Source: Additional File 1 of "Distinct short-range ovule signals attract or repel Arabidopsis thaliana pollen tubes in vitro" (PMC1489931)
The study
The authors built an in vitro assay for Arabidopsis thaliana in which the top of a pistil (stigma and style) is cut off, pollinated and laid on agarose growth medium near excised ovules. They use it to study how pollen tubes behave around ovules.

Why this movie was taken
It is the basic demonstration of the assay. Pollen comes from LAT52:GFP plants (Columbia), so pollen tubes carry GFP (green). The pistil and the ovules, by the general methods, come from the male-sterile mutant ms1 (Landsberg), whose female parts are normal and unpollinated before the assay. Single panel: cut pistil at the top, six excised ovules on the medium below. For time-lapse, ovules were placed with their micropylar end (the micropyle is the ovule's opening) closest to the pistil. Fluorescence and what is probably the bright-field image (shown in blue; the caption does not explain the blue) are merged. One image every 10 min, printed clock 0 to 260 min. Scale bar 100 µm.

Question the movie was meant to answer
Where do pollen tubes grow after leaving the cut pistil, and how do they behave in relation to the ovules?

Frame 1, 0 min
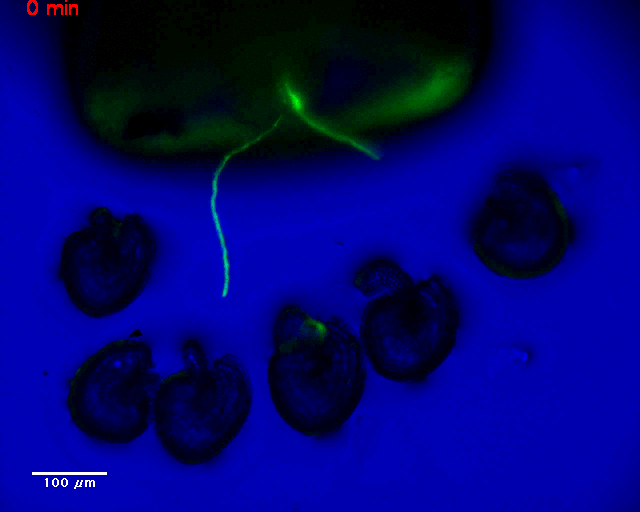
Each pollen tube is a single tip-growing cell: vesicles fuse at its apex to add membrane and wall, turgor drives extension, and the tube carries two sperm. In an intact flower, tubes pass through the stigma, style and transmitting tract, then climb a funiculus (the ovule's stalk) and enter the micropyle. There, other work shows, a synergid cell receives one tube, which bursts and releases the sperm. Synergids are also known to be a source of attractants. Here the ovary and its transmitting tract are gone, so a tube leaving the style must cross bare agarose. The assay asks whether excised ovules alone can redirect it, and from how far away.

Growth through the style has already succeeded. One LAT52:GFP tube has left the cut pistil and extended roughly 180 µm across the medium, with its tip still some 75 µm or more from the nearest ovules. A second tube has only reached about the cut edge, angled another way. All six ovules look intact, and several show the funiculus stub beside the micropylar cleft. None has a tube at its opening; the glow at one stalk is probably autofluorescence. The first tube's gentle curves cannot yet be told from ordinary wandering.

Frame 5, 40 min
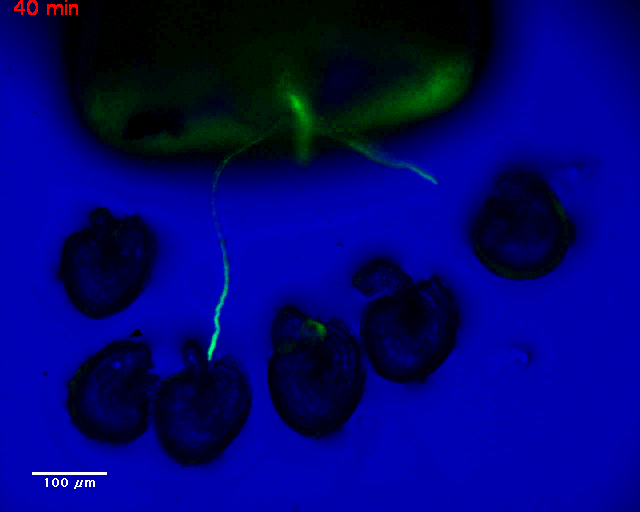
The leading pollen tube has crossed the bare agarose and reached the opening of one ovule, which makes ovule-derived guidance more likely than at the start. In the first 10 min its apex veered toward this ovule, then held that general course with small wiggles. Its tip now lies beside the funiculus, in the micropylar cleft; entry is not yet visible. Probably the tip sensed a diffusible ovule signal and shifted its site of vesicle fusion, but one gentle turn cannot exclude chance.

Both emerged tubes advanced about 85-90 µm, roughly 2 µm/min, so growth continues without an ovary. The second tube has moved onto open medium toward the far ovule, still about 70 µm away, without a clear turn. A third, out-of-focus tube is emerging from the style.

LAT52:GFP fades along the first tube's older shank while staying bright near its tip, consistent with cytoplasm moving forward; in pollen tubes generally, callose plugs seal off the emptied rear.

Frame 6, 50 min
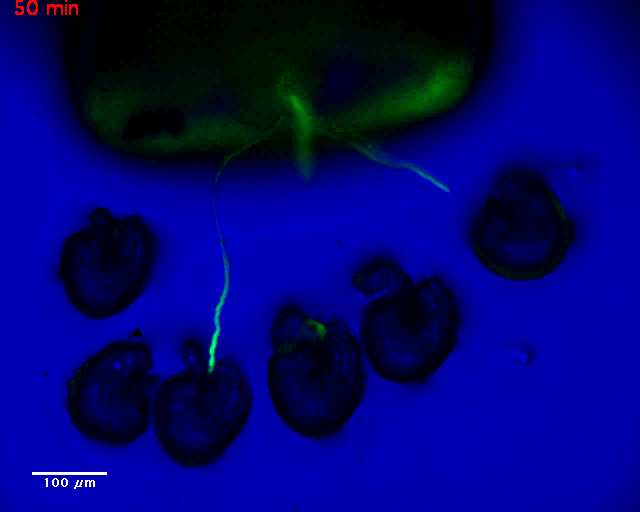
The leading pollen tube is pushing into the cleft between funiculus and integuments, where the micropyle lies. Its tip advanced about 16 µm and swung slightly from its previous heading, away from the funiculus and into the cleft. That small correction at close range fits steering by a short-range cue from the micropyle, probably synergid-derived, though the funiculus and integument surfaces could also have channelled it mechanically. The tip now overlaps the ovule's edge, but this projection cannot show whether it is inside the micropyle. LAT52:GFP remains confined to an intact, bright tube end, so there is no sign of bursting.

The second tube kept a nearly straight course and grew about 19 µm, bringing it within roughly 50 µm of the far ovule; it shows no turn that would reveal guidance. The third tube, still out of focus and probably above the medium surface, extended about 25 µm beyond the cut pistil. The leader's slightly slower growth is too small a difference to indicate arrest.

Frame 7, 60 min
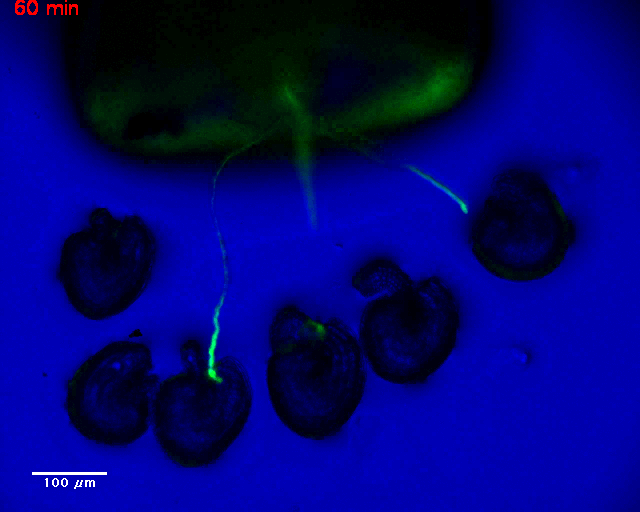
The leading pollen tube has probably begun entering the micropyle. Its apex turned sharply, by roughly 50-60°, away from the funiculus and beneath the edge of the integuments, adding about 15-20 µm. This strengthens the case for a short-range ovule cue redirecting vesicle fusion at the tip, although contact with the cleft wall could also bend it. LAT52:GFP is brightest at the bend and still outlines a narrow end, so the tube has not visibly discharged.

The second tube sped up to about 3.5 µm/min and came within roughly 10-15 µm of the far ovule. Its tip now bends along the ovule's near side; with the micropyle hard to locate there, this could be guidance or wandering. GFP has faded from its older shank, as in the leader.

The third tube reaches about 65 µm farther in projection. Part of that may be the aerial tube sinking toward the medium rather than growth alone.

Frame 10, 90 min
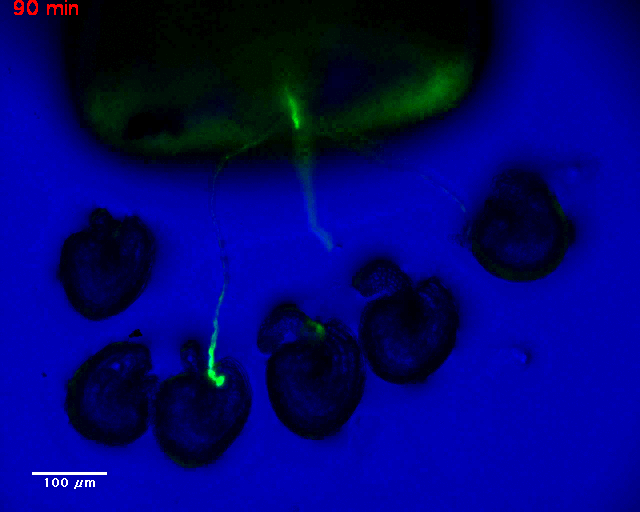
The second pollen tube has probably burst outside the far ovule, losing its cytoplasm and, with it, the chance to deliver sperm. It kept curving along the ovule's flank while slowing from roughly 2 to 1 µm/min. Between 80 and 90 min, almost all its LAT52:GFP vanished, leaving a faint shank, with granular material where the tip had been. Tip-wall failure under turgor explains this abrupt loss better than gradual fading; its cause is unknown, and no entry was seen, so this is not evidence of synergid reception.

The leader has nearly stopped, and its end has become a rounded, brighter knob at the micropylar cleft. GFP is still contained while the shank dims, so cytoplasm is probably collecting in an arrested or swelling tip that has not discharged.

The third tube turned sharply toward the ovules and grew about 35-40 µm, then stalled after 80 min. Being out of focus, it could have bent on meeting the medium or an attractant. A bright front advancing behind it from the style is probably a fourth tube.

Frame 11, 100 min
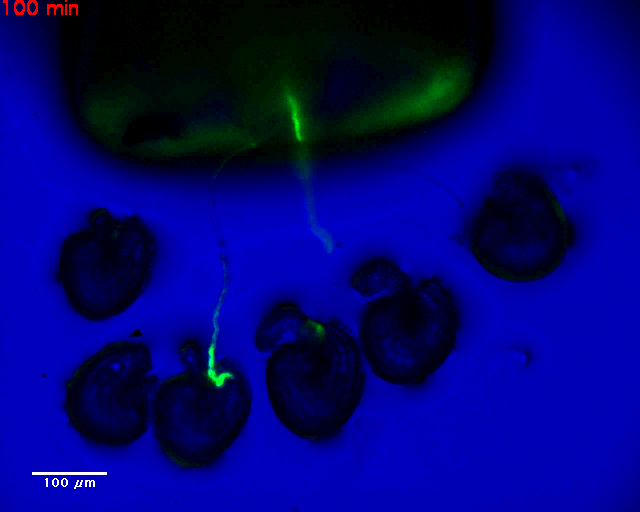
The leading pollen tube is growing again and has not discharged, so the rounded knob at 90 min was a pause or a turn in progress rather than a lasting arrest. From that knob, its tip has sent out a narrow new stretch of about 15-20 µm, hooking farther across the cleft toward the integument edge. Such a repeated change of heading at the opening suggests the apex is still searching for the micropyle or following its curved entrance; projection cannot tell these apart, so entry remains unproven.

LAT52:GFP stays concentrated in this working end, while the older shank is now almost empty, with its walls still visible. The fairly abrupt boundary partway along could mark a callose plug, though callose is not labelled.

The second tube remains an empty trace, supporting a burst. The third has not advanced but keeps its GFP, so it is stalled without discharging. Behind it, the probable fourth tube extends about 15-20 µm through the style.

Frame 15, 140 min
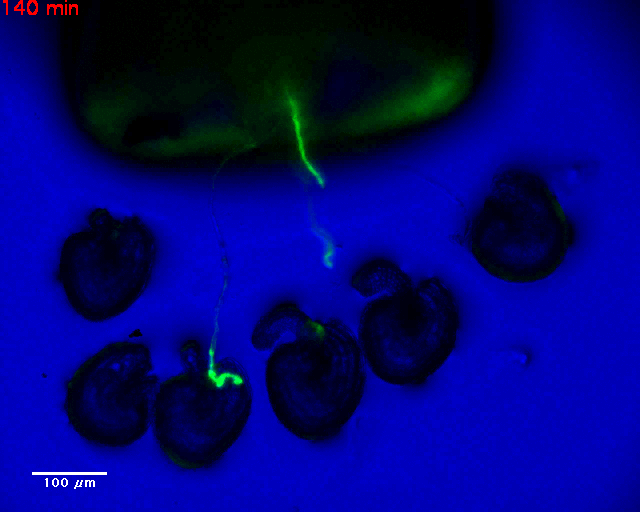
The leading pollen tube has stalled again. In the first 10 min it added about 13 µm, swinging across the ovule's micropylar end. Its tip then barely moved for 30 min, and its end has become rounded as LAT52:GFP collects there, so it has not visibly discharged. In other work, tubes slow at the synergids before bursting; this pause could be that, a tip about to change direction, or one blocked on the integument, since entry is still unresolved.

The third tube has resumed growth, so its stall was temporary. Most of its roughly 18 µm came after 120 min, with GFP collecting in a tip that curls back and forth, probably repeated shifts in its growth site.

The fourth tube is now clearly a separate cell, because its path diverges from the third's. It grew steadily at about 1.5-2 µm/min and left the style, angling generally toward unvisited ovules. That heading was set near the cut edge, so it is not yet evidence of attraction.

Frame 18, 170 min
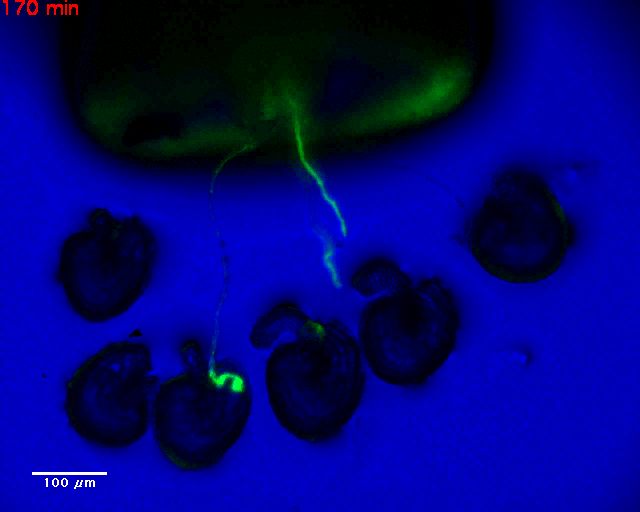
The leading pollen tube has turned once more and is emptying its remaining cytoplasm into its far end. That end bent by nearly a right angle, extended roughly 10 µm along the integument layers and broadened into a bright mass about 15-20 µm across, while LAT52:GFP left the stretch just outside the ovule, mostly by 160 min. The mass lies some 35 µm from where the tube crossed the ovule's edge. In a companion movie of the same study, a tube crosses the integuments and turns along them in the same way before leaving a GFP spot, so entry now looks likely here. The broadening could be the start of discharge into a synergid or a swollen, intact tip.

Near the style, the leader's nearly empty path brightened slightly over roughly 70-80 µm from 160 min. The rise is far below its original signal; a little cytoplasm may have moved back, but it is too weak to show a new tube.

The third tube straightened and grew about 30 µm, slowing toward 170 min. The fourth held about 2.4 µm/min. Both head toward the two neighbouring unvisited ovules, the fourth after a slight turn. This is compatible with attraction, but neither tip has reached an opening.

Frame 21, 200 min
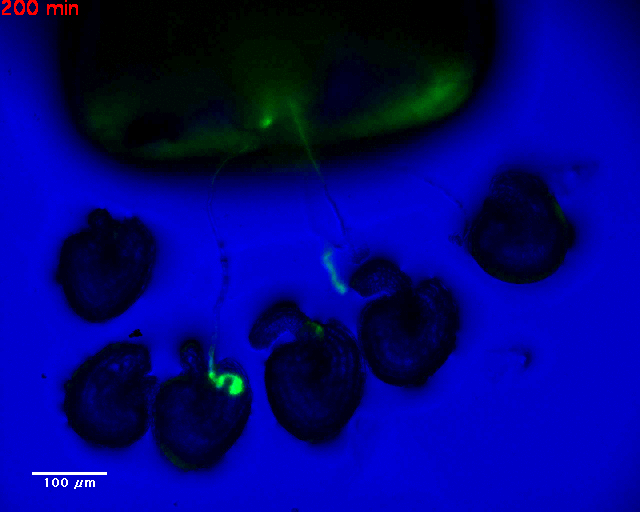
The fourth pollen tube has probably burst before reaching an ovule, losing its cytoplasm and its chance to deliver sperm. Between 170 and 180 min most of its LAT52:GFP disappeared, a granular plume appeared some 30-40 µm beyond its last tip position, beside the neighbouring ovule's funiculus, and its kinked shank pulled straight. Forcible ejection of contents through a failed tip wall explains these simultaneous changes better than reception, as with the second tube; nearing an ovule does not ensure entry.

The third tube has nearly stopped again: it grew less than 10 µm, mostly by 180 min, and its tip sits just short of the same funiculus. GFP remains in its end, so it has not burst.

The leader's mass within the ovule's outline has grown by about a quarter in projected area and reaches a few micrometres deeper. Its GFP has been kept rather than lost, unlike in the tubes that burst on the medium. That fits either discharge into a synergid or an intact, swelling tip. The slight brightening along its old path had gone by 180 min, with no advancing tip.

A bright spot that appeared on the style by 180 min and then intensified is probably a fifth tube's tip.

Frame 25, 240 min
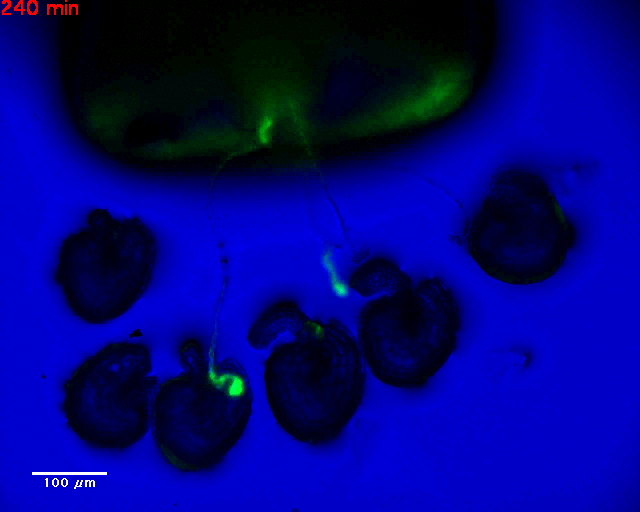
The surviving pollen tubes are mostly holding position while cytoplasm stays or gathers at their ends; only the new fifth tube is clearly lengthening. In the leader, the terminal LAT52:GFP mass has almost stopped enlarging and does not spread deeper into the ovule, while the hooked stretch behind it has dimmed modestly. Total GFP there is roughly maintained, so contents have moved along the tube without escaping. This fits delivery into a synergid, where a confined deposit would be expected, or draining into a swollen, blocked tip. The slow, gradual shift shows no sudden discharge, so reception remains unproven.

The third tube has not advanced, but its end has become rounder and brighter just short of the neighbouring funiculus, especially after 220 min. Turgor is probably swelling a tip whose polarized growth has failed; its GFP shows it has not burst.

The fifth tube extended about 25 µm toward the cut edge, roughly 0.6 µm/min and slower than earlier tubes on the medium, still within the pistil. GFP left in the fourth tube's shank faded further by 240 min, consistent with its burst.

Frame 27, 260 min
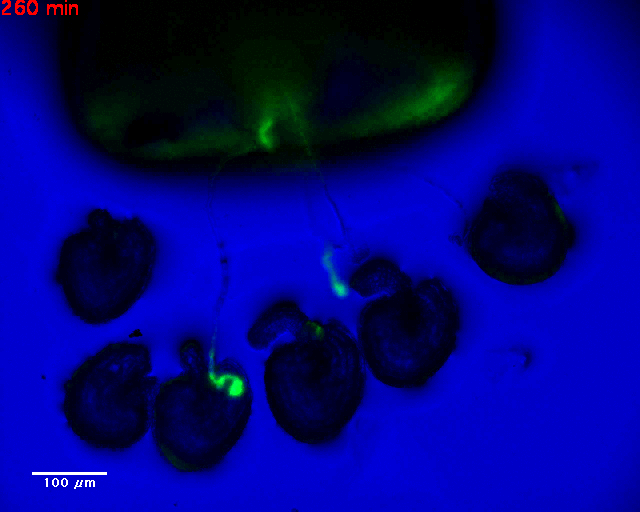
The system has nearly come to rest, with only the fifth pollen tube visibly lengthening. Its tip gained less than 10 µm in 20 min and curved slightly near the cut edge, so it is still growing slowly but has not clearly entered the medium. Its bend is too far from any ovule to read as attraction.

The leading tube's LAT52:GFP mass stays compact within the ovule's outline, and the hooked stretch behind it keeps its signal, so the earlier draining has largely stopped. Its position beyond the integument edge and along the integument layers favours contents held in a synergid, and released reporter at the micropylar end is a known mark of successful targeting [PMC2726614]. A swollen, arrested tip remains possible: in a companion movie, tubes that stalled outside an ovule also formed bright masses. Without a visible burst or labelled sperm, fertilization cannot be inferred. The third tube remains swollen and stalled, retaining GFP.

Overall, one tube turned repeatedly into an ovule after crossing bare agarose, which supports ovule guidance. Two others probably burst outside, so growing near an ovule did not guarantee reception.

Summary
Pollen tubes extend by adding membrane and wall at the apex under turgor, moving their cytoplasm, and normally the sperm, forward. Here they crossed agarose without a transmitting tract. At 0 min the leading tube had left the style. It grew about 2 µm/min, veered toward one ovule, reached its micropylar cleft by 40 min, turned sharply at 60 min, slowed, and hooked again by 100 min. After a pause at 110–140 min its end turned once more, along the integument layers. LAT52:GFP left the shank and collected in a compact mass within the ovule's outline, which grew mainly at 140–200 min and then held, probably delivered into a synergid, possibly kept in a swollen tip.

The second tube bent along the far ovule's flank and probably burst at 80–90 min. The third paused, curled, and stalled near a neighbouring funiculus, its tip swelling by 240 min. The fourth grew toward the same area and probably burst at 170–180 min. A fifth was still growing slowly near the cut edge. The other ovules showed no tube at their openings.

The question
The movie answers this partly. Tubes left the style, crossed bare medium and mostly advanced toward the ovules. One reached a micropylar opening and probably entered: its approach by 40 min and later repeated turns support guidance by the ovule, most strongly at close range. Its slowing agrees with a later study using this type of assay, where tubes slowed within 50 µm of functional but not heat-treated ovules and turned toward ovules from 100–150 µm [PMC2844068]. That study also notes that the cut style itself aims tubes at the ovules, so general heading is weak evidence. The 200 and 260 min frames do not prove reception or fertilization. The other emerged tubes reached no visible opening; two probably burst and one stalled. With no ovule-free or synergid-defective control here, one successful tube cannot exclude chance or mechanical channelling.

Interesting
1. Two tubes lost GFP abruptly beside ovules, each as granular material appeared beyond its tip, and a third swelled nearby. Ovule surface signals or weak tip walls could cause this, or stress on the medium. The losses are clear, their cause is not. Compare burst rates with and without ovules, using a membrane or wall label.

2. One middle ovule's funiculus, with no tube in contact, sprang outward by about 20 µm between 80 and 90 min, after no clear movement before, then crept a little farther. Stored bending or cutting stress may have been released suddenly, perhaps helped by water uptake; this might shift access to the micropyle. The movement is certain, its meaning speculative. Vary medium osmolarity and image faster, in three dimensions.

3. The leader's nearly empty shank near the style brightened slightly at 160–170 min, without an advancing tip, and was back to its earlier level by 180 min. A little cytoplasm may have passed an incomplete callose plug, but the change is barely above the frame-to-frame variation, so confidence is very low. Stain callose with aniline blue and photoactivate GFP in single tubes, with faster imaging.

